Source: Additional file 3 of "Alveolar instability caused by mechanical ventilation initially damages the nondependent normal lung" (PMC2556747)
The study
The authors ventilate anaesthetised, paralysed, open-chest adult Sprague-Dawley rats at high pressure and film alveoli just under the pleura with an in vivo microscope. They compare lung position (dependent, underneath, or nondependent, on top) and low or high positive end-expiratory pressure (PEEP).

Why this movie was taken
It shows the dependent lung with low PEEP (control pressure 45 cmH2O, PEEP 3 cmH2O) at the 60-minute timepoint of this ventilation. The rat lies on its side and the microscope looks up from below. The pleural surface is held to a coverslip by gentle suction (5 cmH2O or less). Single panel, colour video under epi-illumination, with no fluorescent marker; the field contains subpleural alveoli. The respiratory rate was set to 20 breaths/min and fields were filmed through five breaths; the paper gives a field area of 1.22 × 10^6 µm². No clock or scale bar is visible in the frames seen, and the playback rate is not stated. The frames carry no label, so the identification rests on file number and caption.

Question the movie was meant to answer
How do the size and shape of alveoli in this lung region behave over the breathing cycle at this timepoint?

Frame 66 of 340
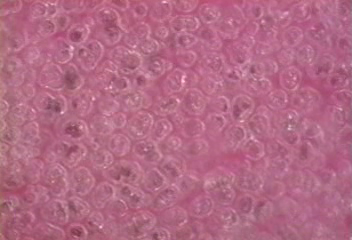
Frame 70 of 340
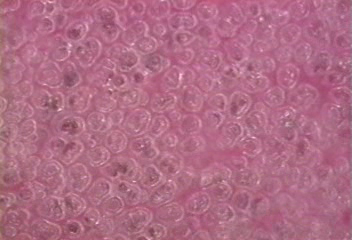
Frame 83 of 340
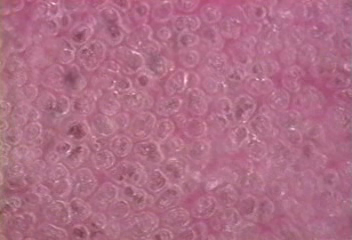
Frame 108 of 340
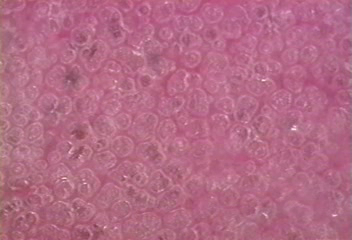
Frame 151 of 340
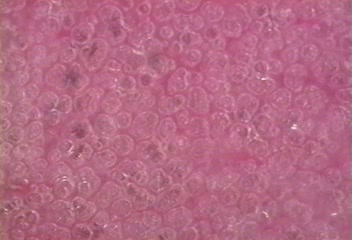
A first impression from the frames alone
The alveolar layer slides by nearly half a diameter at each inflation without visibly expanding. Frames: the same alveoli keep their neighbours, outlines and nearly the same diameters at rest (60, 108, 151, 235) and near peak (78, 168, 257), while the sheet is carried sideways and back. Established: a lung inflated from low PEEP must gain gas somewhere. Inference: the volume is taken up by ducts, deeper or neighbouring lung, or by alveolar growth in depth. Suction or stiff, oedematous septa may restrain this layer. Trapped gas could also hold size at rest. The result looks like stability in a dependent, low-PEEP region after an hour of injurious ventilation, where cyclic closure might have been expected.

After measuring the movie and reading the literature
Surface alveoli slide but barely grow each breath
In this one filmed patch of rat lung the surface air sacs shift sideways by about half their width at each machine breath, while their average visible size stays about the same. The source paper already reports that stability, and the suction holding the lung to glass may exaggerate it.

What could not be tested comes first. The files carry no airway pressure, no depth and no suction-free recording, so why the alveoli hold their size, and where the gas goes, stays open.

What is seen is this. In 3 of 3 complete breaths the alveolar layer moves up-left by 10.0-10.6 px and returns; all 273 grid points were followed. Ten alveoli average 20.6 px across, so the slide is about half a diameter. The period is 90 frames, which matches 20 breaths/min at about 30 frames/s. The displaced phase is very probably inflation, because the field blanches in it, as it does in the collapsing movie when alveoli reopen.

The sheet does not expand. In 3 of 3 breaths the tracked lattice had 0.98 of its resting area; rest-to-rest gave 1.000-1.001 and an imposed 10% expansion was recovered. Outlines were read for ten alveoli in two of the three breaths. Mean peak/rest area was 1.016 (95% interval 0.948-1.084) and 1.025 (0.943-1.107).

One result narrows the first reader's claim. Three of ten alveoli changed by more than 10%, two larger and one smaller, and the pattern repeated across breaths (r = 0.90), with re-reading noise of about 3-4%. These were unblinded eyeball readings of changing reflections, so I do not call them real shape changes; but "nearly the same diameter" is safe only as an average. Growth of 8%, the value the authors cite without suction, is not excluded.

In the other movies, high PEEP repeats the slide without lattice expansion in 2 of 2 inflations, normal lung at low pressure hardly slides, and nondependent low-PEEP lung collapses and reopens.

The best reading is ordinary average stability in a suction-held patch dragged by the inflating lung. Suction restraint and true stability cannot be separated here. Trapped gas has no support, and oedema scores did not differ between groups.

The source paper already says these alveoli are stable and plots about 6% change at 60 min. It discusses ducts and suction. Figure 4 is labelled 60 min but matches Figure 3 at 90 min. Figures 1 and 2 show only set-up and sampling. The slide and the 2-3% contraction were not found there; the first is expected mechanics, the second most likely optical. The finding is sound in outline and ordinary.

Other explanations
1. Suction/coverslip restraint is the main cause: about 45%. For: the authors' earlier suction data, and a review saying suction prevents adequate assessment of alveolar dynamics. Against: in the same apparatus S2 alveoli collapse and reopen, and the reported suction-free change is only 8.3%.
2. True stability with volume taken by ducts, depth or other lung is the main cause: about 40%. The paper's own discussion; untested here.
3. Gas trapping holds size at rest: about 5%. No evidence for it; needs pressure or flow.
4. Stiff oedematous septa dominate: about 10%. Oedema scores did not differ among groups though stability did.
Separate artefact questions:
5. Camera or stage motion explains the slide: about 5%. The nonuniform field and the nearly fixed spot argue against it. Coverslip moving with the lung is not excluded if the spot lies in the camera optics.
6. The 2-3% image contraction is magnification, tilt or height change: about 80%. S4 is nearly isotropic, which fits. The main movie is nearly uniaxial (1.002 and 0.977), which simple magnification does not give.
7. The per-alveolus changes are shifting reflections or reader bias: about 65%. For: unblinded reading, changing reflections, opposite signs. Against: they repeat across two breaths (r = 0.90), though reader bias could also repeat.

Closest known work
Nearest: PMC2556747 (source, opened): same movie and same conclusion of stable size. New here is only the measured slide and the small lattice contraction, both probably mechanical or optical.
PMC2206429 (opened by passages): same laboratory and ventilation; normal alveoli do not change size appreciably even at large tidal volume; 1.1% with suction, 8.3% without. No slide or lattice strain in the passages read.
PMC7145899 (opened by passages): review; suction windows reduce motion but prevent adequate assessment of alveolar dynamics; closed-chest work with OCT found distension; dark-field reflections can overestimate alveolar size.
PMC3061808 (opened): rat endoscopy; alveolar area increases with pressure, less so under dynamic conditions. Differs in having no described suction-held coverslip and in finding growth.
PMC3966245 (opened by passages): rabbit, pleural space intact; alveolar area increases with pressure, with heterogeneous alveolar mechanics.
PMC7105828 (opened by passages): review; instability takes time to appear under low PEEP.

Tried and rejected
Automatic polar outlines gave area ratios from 0.69 to 1.65 (median 1.08) but jumped between rims and neighbours; rejected. Patch-scale matching recovered a synthetic 1.2-fold area change as 1.21 and a rest-rest null of 1.00, but rest-to-peak it gave median 1.00 with an interquartile range of 0.69-1.12, correlations of 0.43-0.84 and several fits at the search limit; rejected as a size measure. Lattice tracking in S2 gave 0.98-0.99 at reopening, but residuals were about 4 px because alveoli collapse; not used. Lattice area was not taken as alveolar size, because a tethered sheet can hide outline change. The red-area fraction separates S2 (0.98 to about 0.1) from the main movie (0.01 to 0), but S1, without collapse, changes 0.52 to 0.05, so it reads overall colour as well as collapse; not relied on as a collapse count.

